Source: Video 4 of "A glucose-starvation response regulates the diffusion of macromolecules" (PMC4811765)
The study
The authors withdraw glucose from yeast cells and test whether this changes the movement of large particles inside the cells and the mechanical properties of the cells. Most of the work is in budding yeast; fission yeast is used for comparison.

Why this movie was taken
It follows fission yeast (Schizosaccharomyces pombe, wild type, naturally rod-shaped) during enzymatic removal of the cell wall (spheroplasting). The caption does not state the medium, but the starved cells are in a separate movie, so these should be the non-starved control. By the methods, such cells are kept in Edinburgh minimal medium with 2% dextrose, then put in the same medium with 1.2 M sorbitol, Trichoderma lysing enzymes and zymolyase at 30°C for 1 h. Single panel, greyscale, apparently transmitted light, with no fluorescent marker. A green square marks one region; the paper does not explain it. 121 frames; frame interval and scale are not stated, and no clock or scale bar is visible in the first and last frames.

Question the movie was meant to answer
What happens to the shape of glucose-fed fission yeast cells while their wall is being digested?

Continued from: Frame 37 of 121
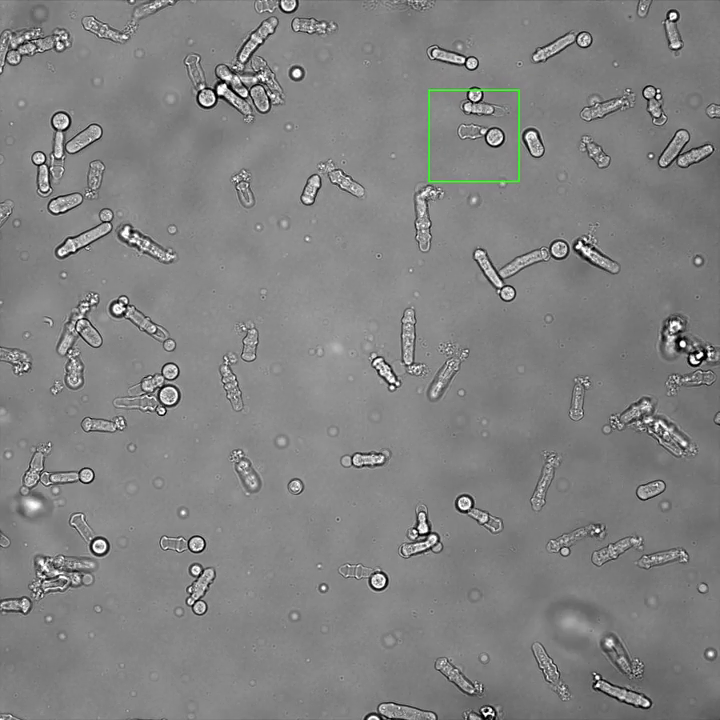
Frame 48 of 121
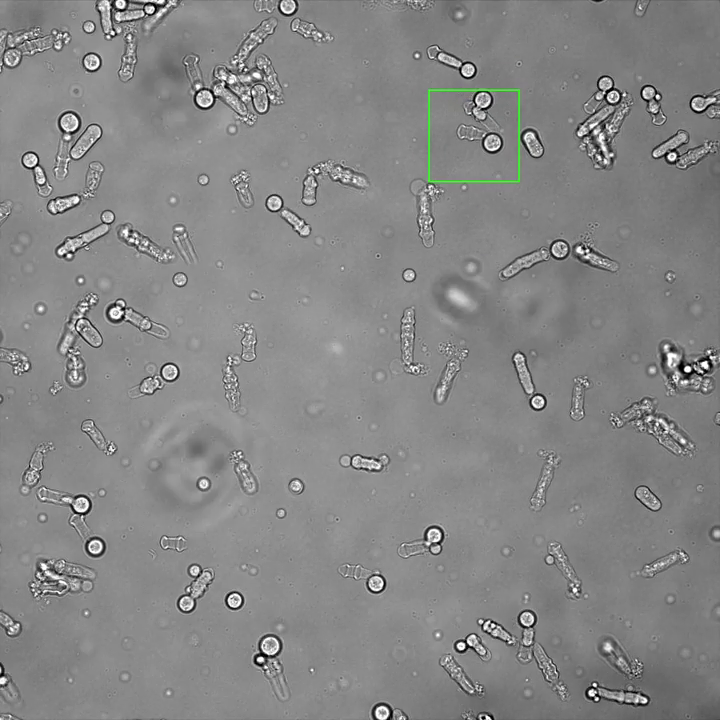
Extrusion is finishing in many cells, and the protoplasts stay spherical. The upper boxed cell passes almost everything through its opening: its sphere enlarges, a pale husk remains, and a small body lingers near the exit. The vertical rod at upper left, a rod at lower left and one in the lower-central group likewise become thin shells beside larger spheres. Exit can therefore be nearly complete without the wall dissolving, supporting a glucose-fed cytoplasm that flows and relaxes once released.

The lower boxed sphere takes in its last plug and then hardly grows, as expected now that its husk is empty. It holds about four times the volume it had when it first became a clear sphere. One lower-left protoplast separates from its husk and drifts off still round, whereas another drifts with its husk, so some remain tethered. The long bent cell has paused: its sphere keeps its size, perhaps because the neck sealed, although a short clear cup has begun to open at its far tip.

Lysis also continues: the long rod in the upper-left clump becomes pale and granular. Several smooth rods remain, showing uneven digestion. The three on the left are slightly wider than before their neighbours failed, so their walls may be yielding without opening.

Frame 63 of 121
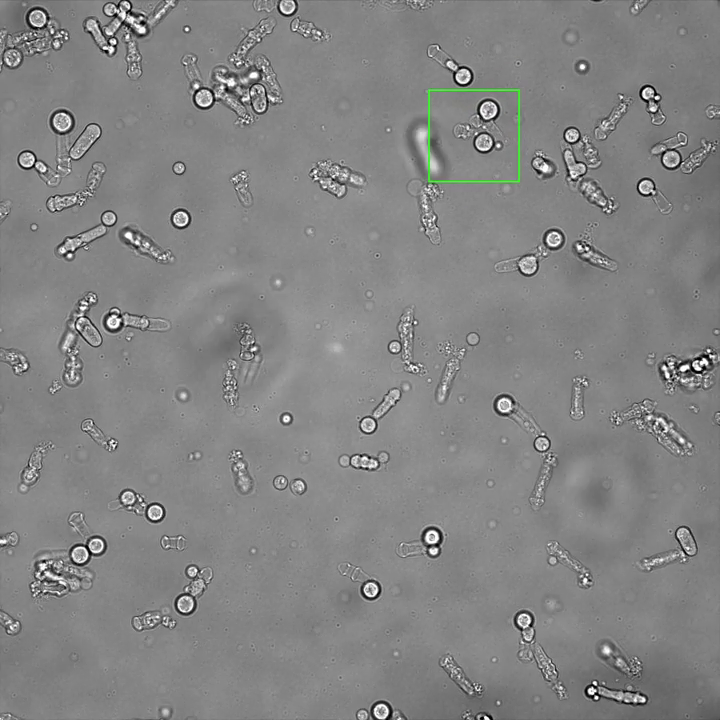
Several cells now show that a wall can fail more than once, and not only at its ends. The long bent cell below the box had paused; a bulge then breaks out through its flank, grows over about ten frames into a second sphere, and leaves a pale husk behind. The old terminal sphere stays separate, so the first outlet had probably sealed. A rod in the group right of the box begins the same way, with a sphere at one end and a new bulge on its side. The rod farther below the box, with a sphere at one end, instead empties through its opposite end. Each escape is local, and the rounded portions keep separate membranes.

A single opening can still suffice: at far right, a small terminal sphere grows as its rod becomes a clear shell, and the cell just above the box empties further.

The emptied walls are still being digested. The lower boxed husk, which kept its rod outline long after its protoplast left, shortens abruptly to a small crumpled remnant within a few frames.

Rupture persists too, since a filled short rod at left abruptly pales and gains a granular tuft. Released protoplasts stay spherical, with no return toward rods, while a few intact rods show that enzyme access or wall resistance still varies.

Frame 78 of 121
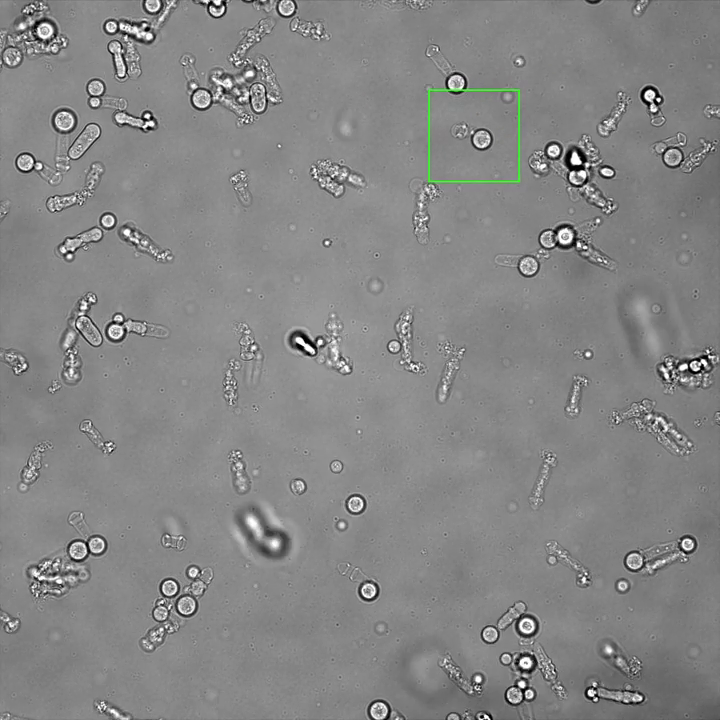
Wall failure is slowing, but it has not stopped. In the group right of the box, the rod with a bulge on its flank finishes emptying: the bulge becomes a full sphere and a clear husk runs from it to the separate sphere at the other end. At upper left, the rod with a terminal sphere begins to swell just behind that sphere, a sign that more of its contents is gathering at the outlet. The cell just above the box finishes emptying, its husk now clear.

Many protoplasts persist as smooth, granular spheres of nearly constant size, so the membrane is probably intact and in osmotic balance with the sorbitol. A free protoplast left of centre crosses much of the field without bursting or deforming. The upper boxed protoplast also drifts away still round, but its spent husk trails with it, so membrane, residual wall or simple adhesion still joins them. The lower boxed one stays in place.

The two-ended husk from below the box moves as one unit, with both spheres attached but separate, and settles against the pale rod at lower right. The smooth rod formerly there drifted away, so it did not turn into those spheres.

Three plump, smooth rods on the left keep their rod form, so wall resistance or enzyme access still differs between cells. Most husks keep their outlines too: their glucans are breached, not dissolved.

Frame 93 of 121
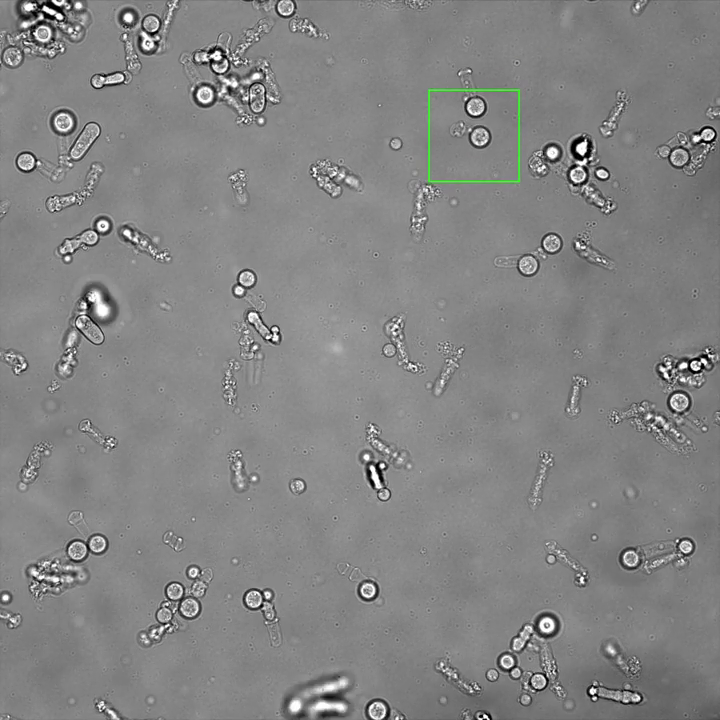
Extrusion continues late and slowly in a few cells. At upper left, the rod with a terminal sphere swells behind its outlet until that part is a rounded body about a third wider than the rod had been, while the rest of the rod narrows. Its contents are leaving a second time, since the older sphere stays separate beside the new one. At lower right a short rod becomes waisted and lobed, as expected if its cytoplasm has begun to flow through a gap.

Other protoplasts are stable, and drift tests how firmly they are joined to their husks. The upper boxed protoplast, which had come to rest against the bent cell's spheres, breaks away, travels down and lodges by debris at the far right, still round and with its husk still attached. The protoplast just above the box swings into it, also with its clear husk trailing. A partly emptied cell from the left likewise crosses the field with its sphere, small bleb and husk together. Membrane or residual wall probably holds these pieces, though ordinary adhesion could do so.

I see no clear new lysis. The three plump rods on the left keep their shape, so their walls still resist.

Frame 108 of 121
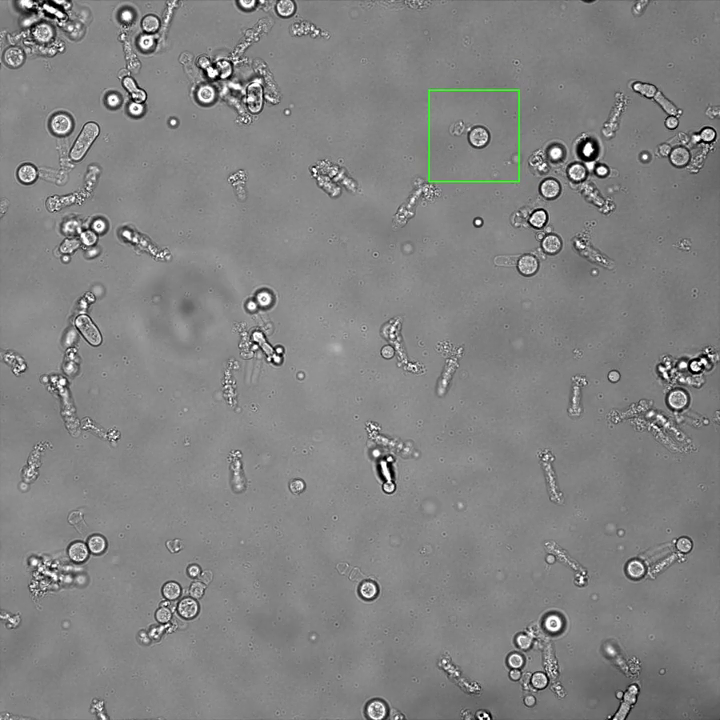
A few walls still give way, and the rounding can be watched step by step. At lower right, the lobed short rod flows into one end: a bulb grows there while the rest shrinks to a thin, crumpled tail. The change is gradual and the tail remains, so this is late escape, not a cell turned on end. A three-lobed body that drifted in below the box does the same, its lobes smoothing into a single rounded mass beside a pale husk. Intermediate shapes like these suggest that the released cytoplasm relaxes over several frames rather than at once.

Protoplasts that finished earlier keep their round form and size as they drift, as expected for intact membranes balanced by sorbitol. The lower boxed protoplast stays put, while its visitor rolls past and lodges below and right of the box. Its faint husk still trails as it arrives and is then hidden among the neighbouring cells, so the two probably remain joined. Another protoplast leaves the field near the bottom with its husk attached.

At upper left, a drifting cell settles on the rod that was rounding up beside its terminal sphere and partly hides it. What remains visible of that rod is a pale, granular stub. The three plump rods on the left still have not rounded, so their walls resist even now.

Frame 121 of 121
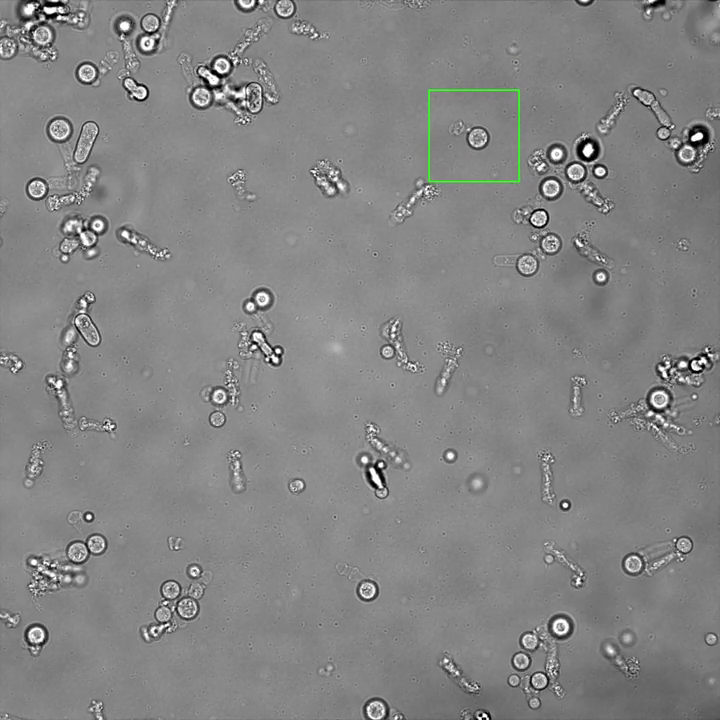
The system is close to its end state: earlier protoplasts stay round, I see no clear new rupture, and the last extrusions are completing. At lower right, the pear-shaped cell draws in its narrow neck and becomes nearly spherical beside a crumpled wall remnant, and the formerly three-lobed cell below the box also becomes rounder. Two spheres from upper left travel together to a granular husk left of centre, changing their orientation to each other without deforming or fusing. A thin tether or hidden wall remnant could link them, but shared flow would also keep them close. The boxed protoplast is unchanged, and at upper left one swings with its husk still attached. Other spheres drift in ready-made, so they are not new escapes. Three plump rods still resist, so the treatment is incomplete here.

Overall, these presumably glucose-fed cells lose their rod shape by leaving through local wall breaches, not by rounding within a softened wall. Their spherical form fits a fluid cytoplasm shaped by membrane tension and osmotic balance. Many others lysed instead, leaving rod-shaped husks that say little about living cytoplasm. Whether starvation stiffens the interior needs the companion movie.

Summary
A glucan-based wall holds fission yeast as rods, and enzymes must cut it before the cell can change shape. Frame interval is unknown, so times are frame numbers. The first walls failed early and one at a time: a short rod burst at frame 5, another at 7 and a third at 8, while a cell at the upper edge had a bleb by 4 and an empty wall cup by 9. Openings were local, mostly at cell ends, with two outcomes. Some cells burst, paling as granular material appeared at a tip. In others, smooth spheres grew while the contents withdrew from the wall, probably driven by residual pressure and membrane tension. The lower boxed cell shows this: a faint bleb at 8, a clear wall cup by 18, and an empty husk by 48 beside a sphere of about four times its frame-11 volume. Extrusion and lysis were widespread by 37-48. A few cells were still extruding late: one rounded up behind its outlet at 78-97, and two more became round between about 93 and 121. Finished protoplasts stayed round, fitting osmotic support by sorbitol. Digestion also went on after cells left: the lower boxed husk collapsed to a small remnant around 59-63, and others faded.

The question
The movie answers this clearly for cells that survive: they become spheres, mainly by squeezing out through local openings rather than by rounding inside a softened wall. Frames 8, 18, 48 and 121 show the sequence in the box, and frame 48 shows it in many other cells. Earlier work with similar enzymes in 1.2 M sorbitol also describes cells escaping their walls, within ten to twenty minutes at 37°C, and giving round spheroplasts [PMC3240611]. Many cells here instead lyse, leaving rod-shaped husks that say nothing about whether living cytoplasm holds a shape, and a few remain rods. The spheres fit a fluid cytoplasm, but the movie measures no mechanics. The companion movie of starved cells gives a telling contrast: its boxed cell slides out of its wall at frames 13-18 as a rod and is still a rod afterwards, although one other cell there does form a sphere. The fed state here is still inferred, and timing is uncalibrated.

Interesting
1. Escape favours cell ends but does not require them. Walls at ends may be thinner, newly made or remodelled at growth and division, yet the long bent cell (49-60) and a rod right of the box (59-70) each released a second sphere through the flank (moderately sure of the end bias, which was not counted; its cause is a guess). Marking old and new ends and birth scars before digestion would test this.

2. The three rods I called resistant also changed: they became smoother and about a tenth wider between frames 21 and 93, and were still rods at 121. Their walls may have softened evenly and stretched without a breach. Stretching needs internal pressure, which 1.2 M sorbitol should at first remove, since about 0.4 M is already isotonic [PMC10274794]; the cells may have rebuilt it by making solutes (fairly sure of the widening, unsure why). Measuring width alongside a wall stain, then changing sorbitol concentration, would separate softening from osmotic swelling.

3. One cell can make several separate spheres, as the long bent cell did by 63, and some small ones detach early. Membrane necks probably reseal, so some spheres may lack a nucleus (moderately sure of resealing; the nucleus is a guess). Nuclear and membrane markers, with photobleaching across the necks, would test this.

